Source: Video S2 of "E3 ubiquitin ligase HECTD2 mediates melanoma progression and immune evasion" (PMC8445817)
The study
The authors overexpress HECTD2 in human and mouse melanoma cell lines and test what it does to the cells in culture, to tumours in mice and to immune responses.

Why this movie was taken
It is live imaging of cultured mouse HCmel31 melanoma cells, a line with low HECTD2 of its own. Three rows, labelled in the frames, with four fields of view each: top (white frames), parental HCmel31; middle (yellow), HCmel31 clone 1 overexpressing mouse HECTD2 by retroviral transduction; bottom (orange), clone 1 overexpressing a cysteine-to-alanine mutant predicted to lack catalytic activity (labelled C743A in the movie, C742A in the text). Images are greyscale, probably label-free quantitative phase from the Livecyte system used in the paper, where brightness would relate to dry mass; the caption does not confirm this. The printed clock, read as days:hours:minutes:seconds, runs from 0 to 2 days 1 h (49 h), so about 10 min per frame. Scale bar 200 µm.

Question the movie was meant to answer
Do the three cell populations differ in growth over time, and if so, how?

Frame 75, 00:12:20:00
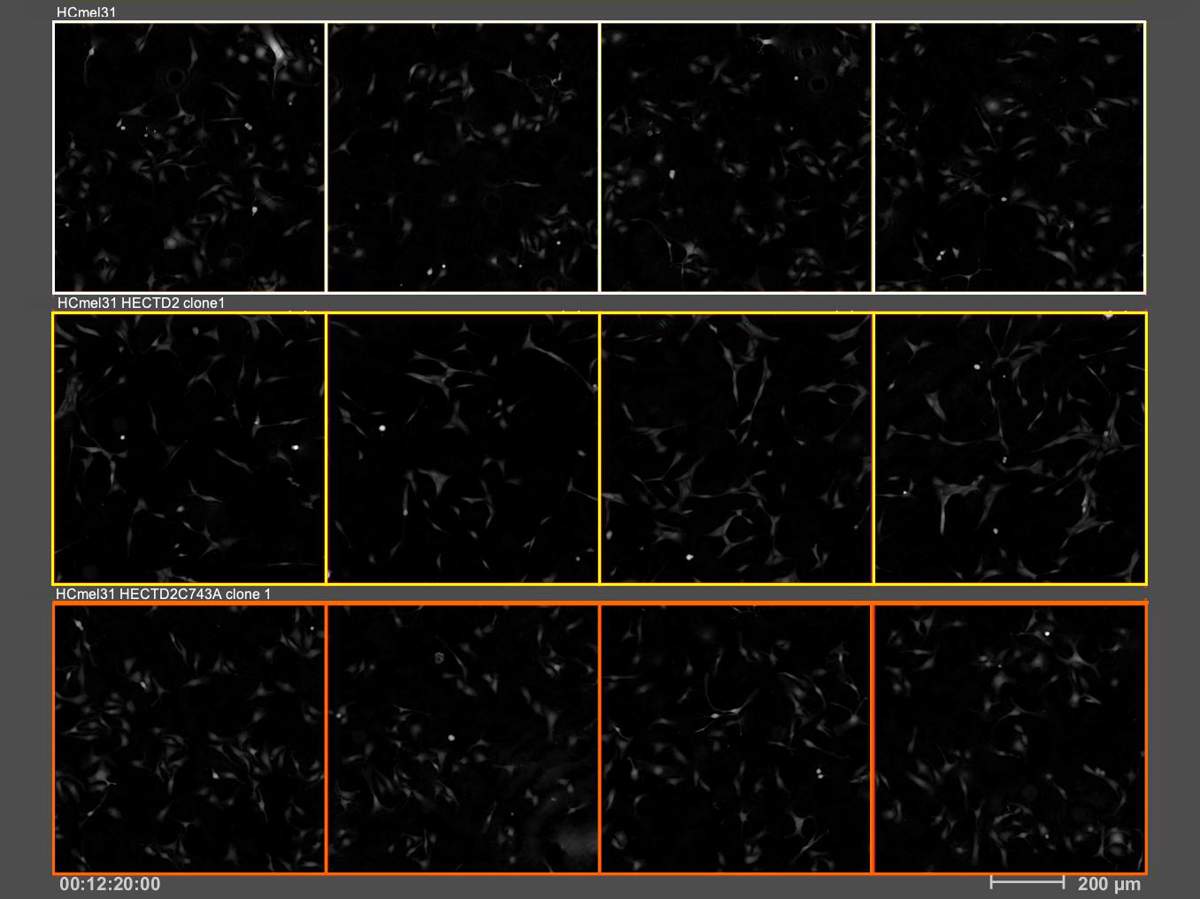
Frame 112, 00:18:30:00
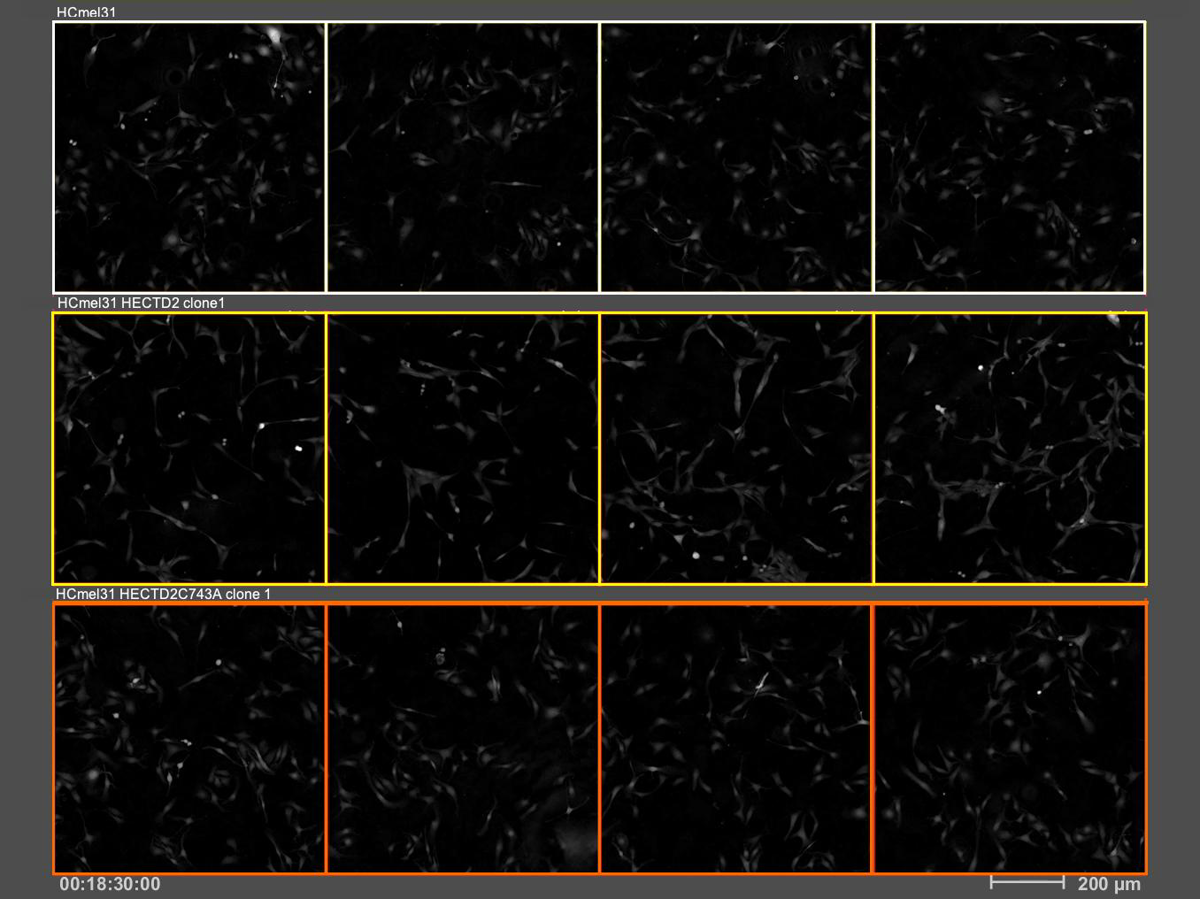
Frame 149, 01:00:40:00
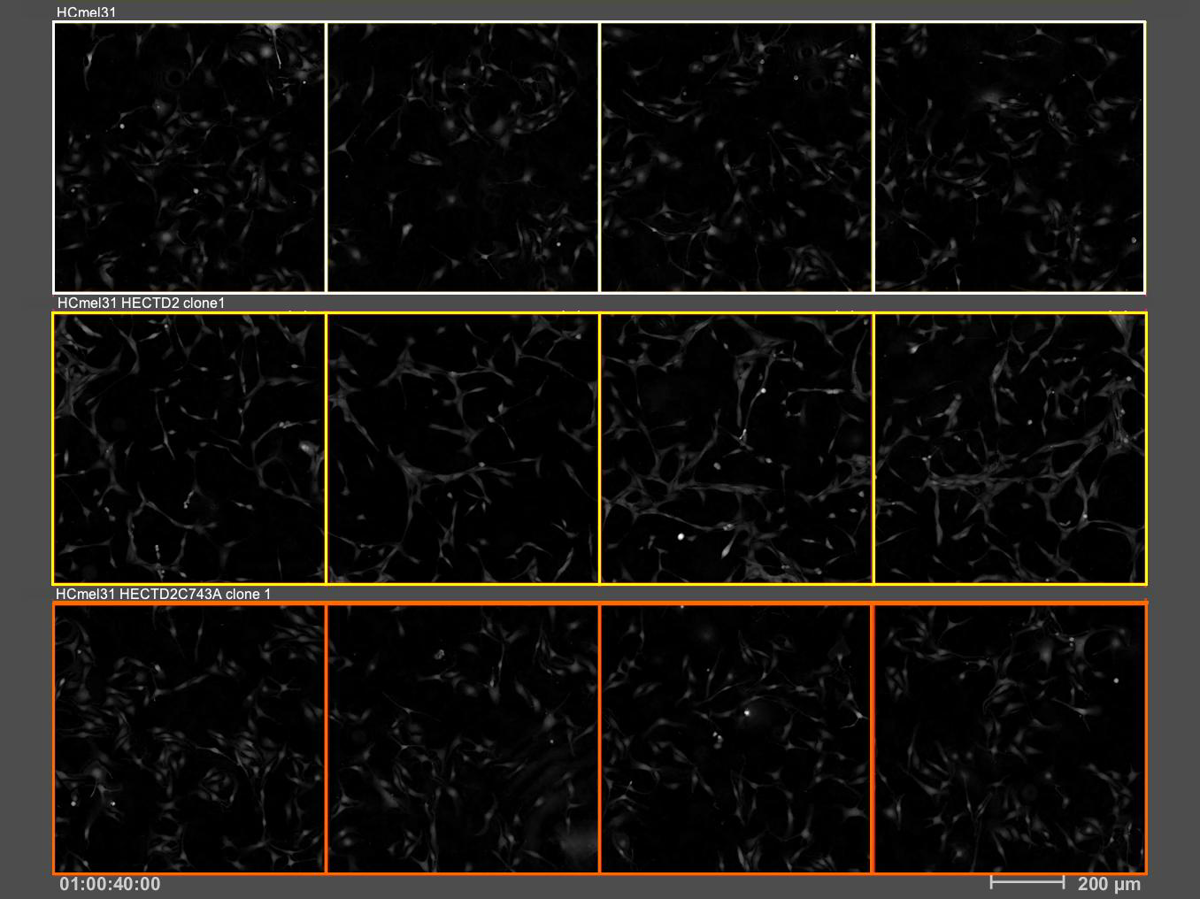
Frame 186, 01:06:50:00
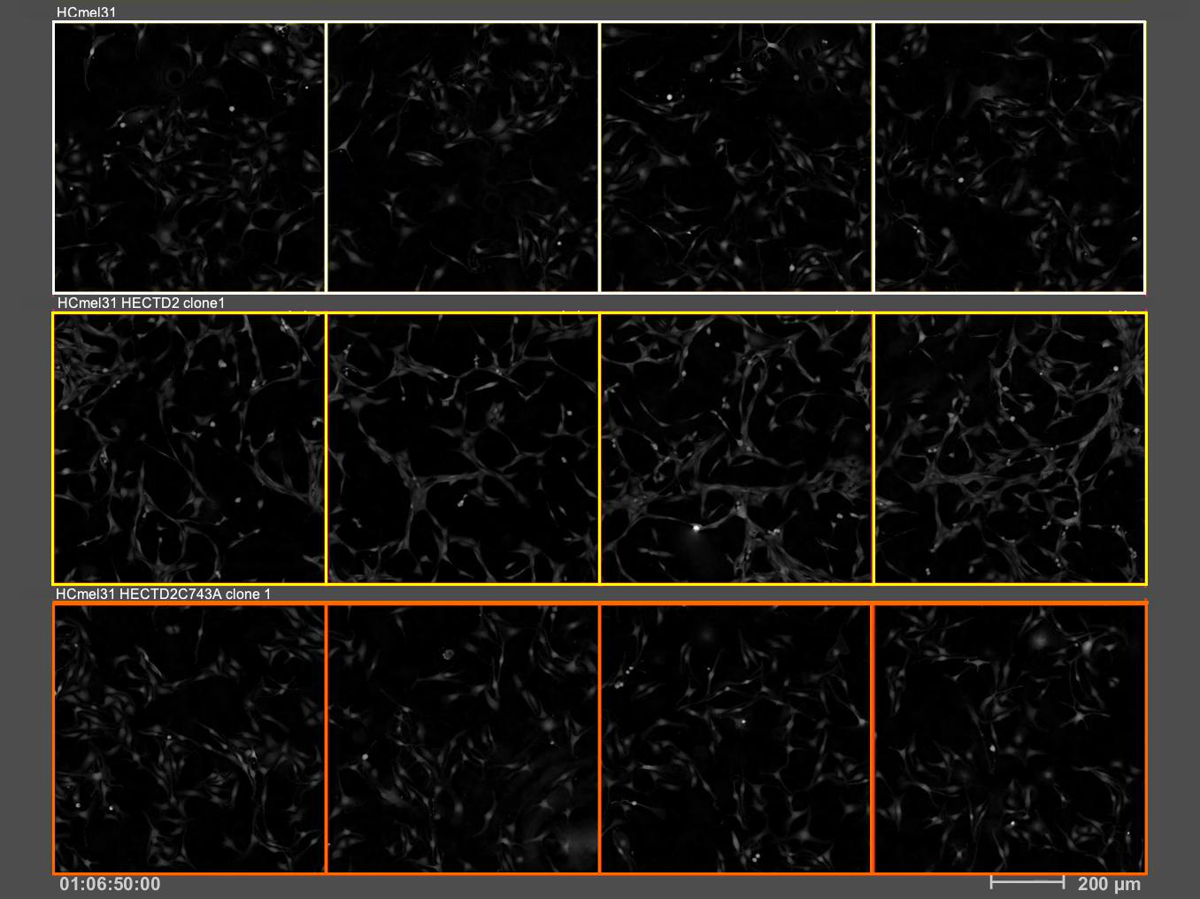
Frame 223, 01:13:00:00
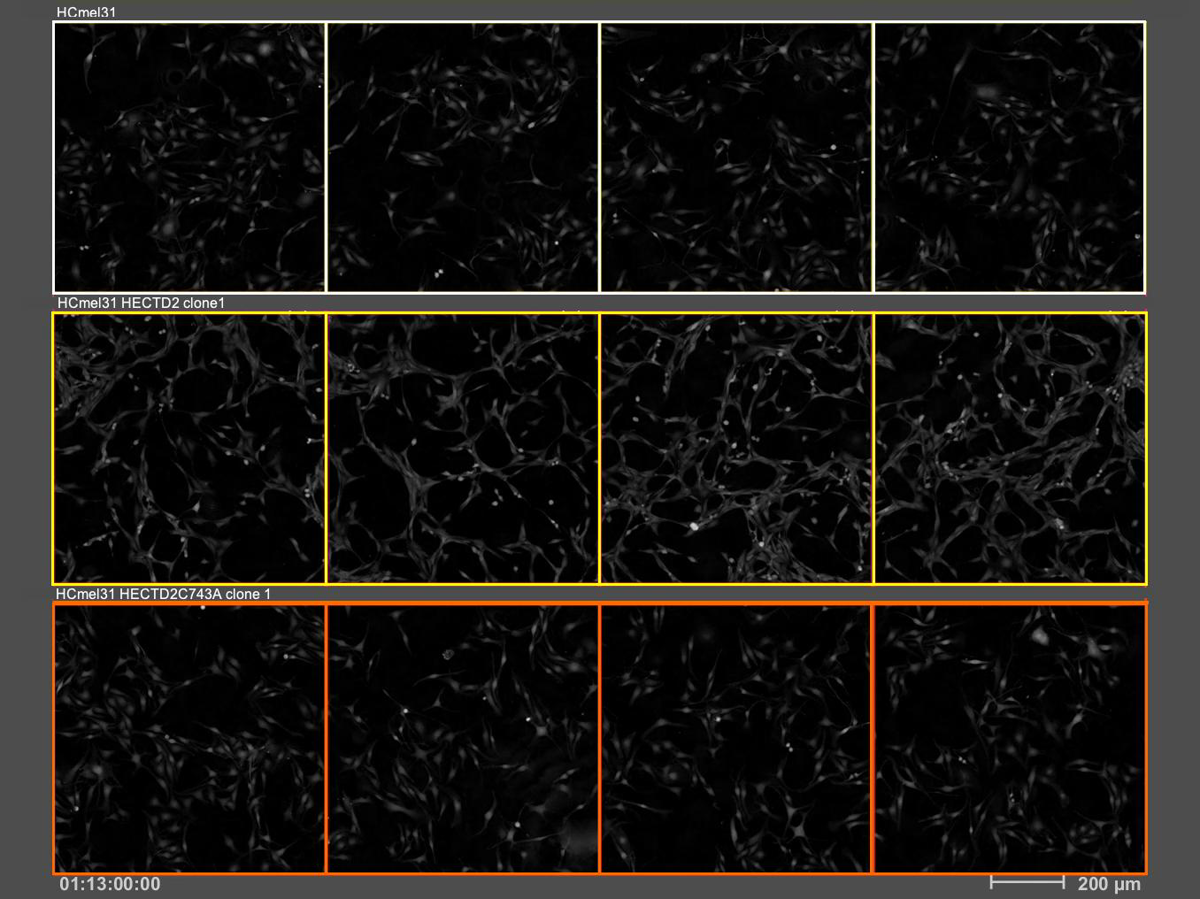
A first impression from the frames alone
A sustained growth-rate advantage that the catalytic mutant lacks, with no plateau despite packing. Measured in the notes: HECTD2 starts sparsest, yet from 12 h its signal doubles about every 14 h and its count about every 19 h, against 35 to 37 h for the other two rows. Short-lived round bodies are only about 1.5 times as frequent per counted cell. Round pairs still appear inside the densest bands at 46 to 49 h. Inference: faster cycling explains part of the gain, but lower death, better attachment or weaker contact inhibition could add to it. The match between C743A and parental cells fits a need for ubiquitin transfer, but protein levels are unknown.

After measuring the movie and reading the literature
HECTD2 clone grows faster, with more frequent divisions
In this film one HECTD2-overexpressing clone of mouse melanoma cells gains mass about two and a half times faster than parental or mutant cells and divides about three to four times as often, which is the growth advantage the paper already plots.

What cannot be settled comes first. Deaths, cell-cycle length in single lineages and mutant protein level were not measured, so the film shows a growth difference and more divisions, not their cause.

The growth difference is solid. In 4 of 4 HECTD2 fields, mass, area and count rise faster than in all 8 control fields. Mass doubles every 13.4 h, against 33.5 h in parental and 36.5 h in C743A cells. At matched cover it is still 12-15 h against 27-53 h, so the sparse start is not the reason. No splices or material saturation were found.

The first reader's ratio of 1.5 for round bodies does not hold. Drifting debris swells control numbers in a loose count, which gives 1.2-1.7 in my hands too. Counting transient rounding and merging daughters gives 2,233 events in HECTD2, 427 in parental and 380 in C743A cells. In a shuffled sample scored with labels hidden, 21 of 32 HECTD2 events are clear divisions and 9 unclear; parental cells give 19 of 32, C743A 22 with 3 unclear. Corrected rates are 4.2-6.0, 1.4 and 1.4-1.6 per 100 cells per hour, against net mass growth of 5.2, 2.1 and 1.9. Divisions can thus cover HECTD2 growth, but they fall short in controls, so detection is probably unequal and the accounting is good only to about 30%. A very high brightness threshold even reverses the ratio, because HECTD2 divisions are dimmer. More frequent division is the likely main cause; a smaller contribution from survival is not excluded.

No plateau is seen: events per mass stay flat at 6.30, 6.42 and 6.39. Area and count growth do slow late, the count probably through undercounting. With 43% of the surface bare, contact inhibition is untested.

The need for catalysis is plausible only. Mutant RNA matches wild type, but only wild-type protein is blotted. Clone 2 shows a far smaller effect, and B16 and BrafV600E cells gain nothing, so part of the clone 1 effect may be clonal. Video S1 repeats the direction weakly, and its counts over four days do not separate.

The paper reports this outright, in its text on this video, Fig. 3c and Fig. S5; Fig. 4 shows a smaller gap. Only the direct division count is left as new.

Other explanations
1. Lower death or better attachment as a major part (about 15%). FOR: less apoptosis reported in renal cancer cells with HECTD2 (PMC8739985); division and growth match only to about 30%. AGAINST: division differs at least 2.6-fold, and control shortfall is in the direction of missed divisions, not excess death. Death not measured.
2. Clone-specific trait, selection or altered cell identity, with HECTD2 a contributor only (about 25%, compatible with faster division). FOR: clone 1 is an outlier in size and growth at similar RNA; 990 proteins differ, with Melan-A, PMEL and TYRP1 among the top losses. AGAINST: clone 2 and human IGR-1 move the same way. The film has one clone.
3. Weaker contact inhibition as the main cause (under 10%). AGAINST: the gap is full at 12-20 h and at matched cover. Saturation itself is untested.
4. Poorly expressed mutant protein (about 25%). No test in film or paper.
5. Display or segmentation artefact for growth (under 3%); unequal division detection inflating the 2.6-4.2 ratio somewhat (about 50%).

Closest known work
PMC8445817 (source; passages, figures and supplements opened) is the nearest: same cells, same film, same result, same mutant control. What is left as new is only a direct division count, and that its rate per mass stays flat while cover rises to 57%.
PMC8739985 (passages opened): HECTD2 raises proliferation and lowers apoptosis in renal lines 786-O and A-498; different tumour, no catalytic mutant in the passages read.
PMC12005811 (passages opened): HECTD2 raises proliferation of liver cancer cells under lenvatinib through KEAP1; different tumour and drug setting.
PMC9038766 (abstract only): HECTD2 upregulation accompanies growth suppression in colorectal cancer, the opposite direction.

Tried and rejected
Loose round-body count: mixes in debris and persistent bright cells, ratios 1.2-1.7. Fixed thresholds of 130 and 150: miss dimmer HECTD2 mitoses. Un-thresholded signal: 16 against 42-45 h, inflated in controls by background. My own first claim that division and growth agree within 20% in every row: withdrawn after shuffled scoring. Late slowing of counts as a true plateau: not favoured, since event rate per mass is flat, but not excluded. Lineages and deaths: not tracked, unreliable in dense bands at 10 min intervals.

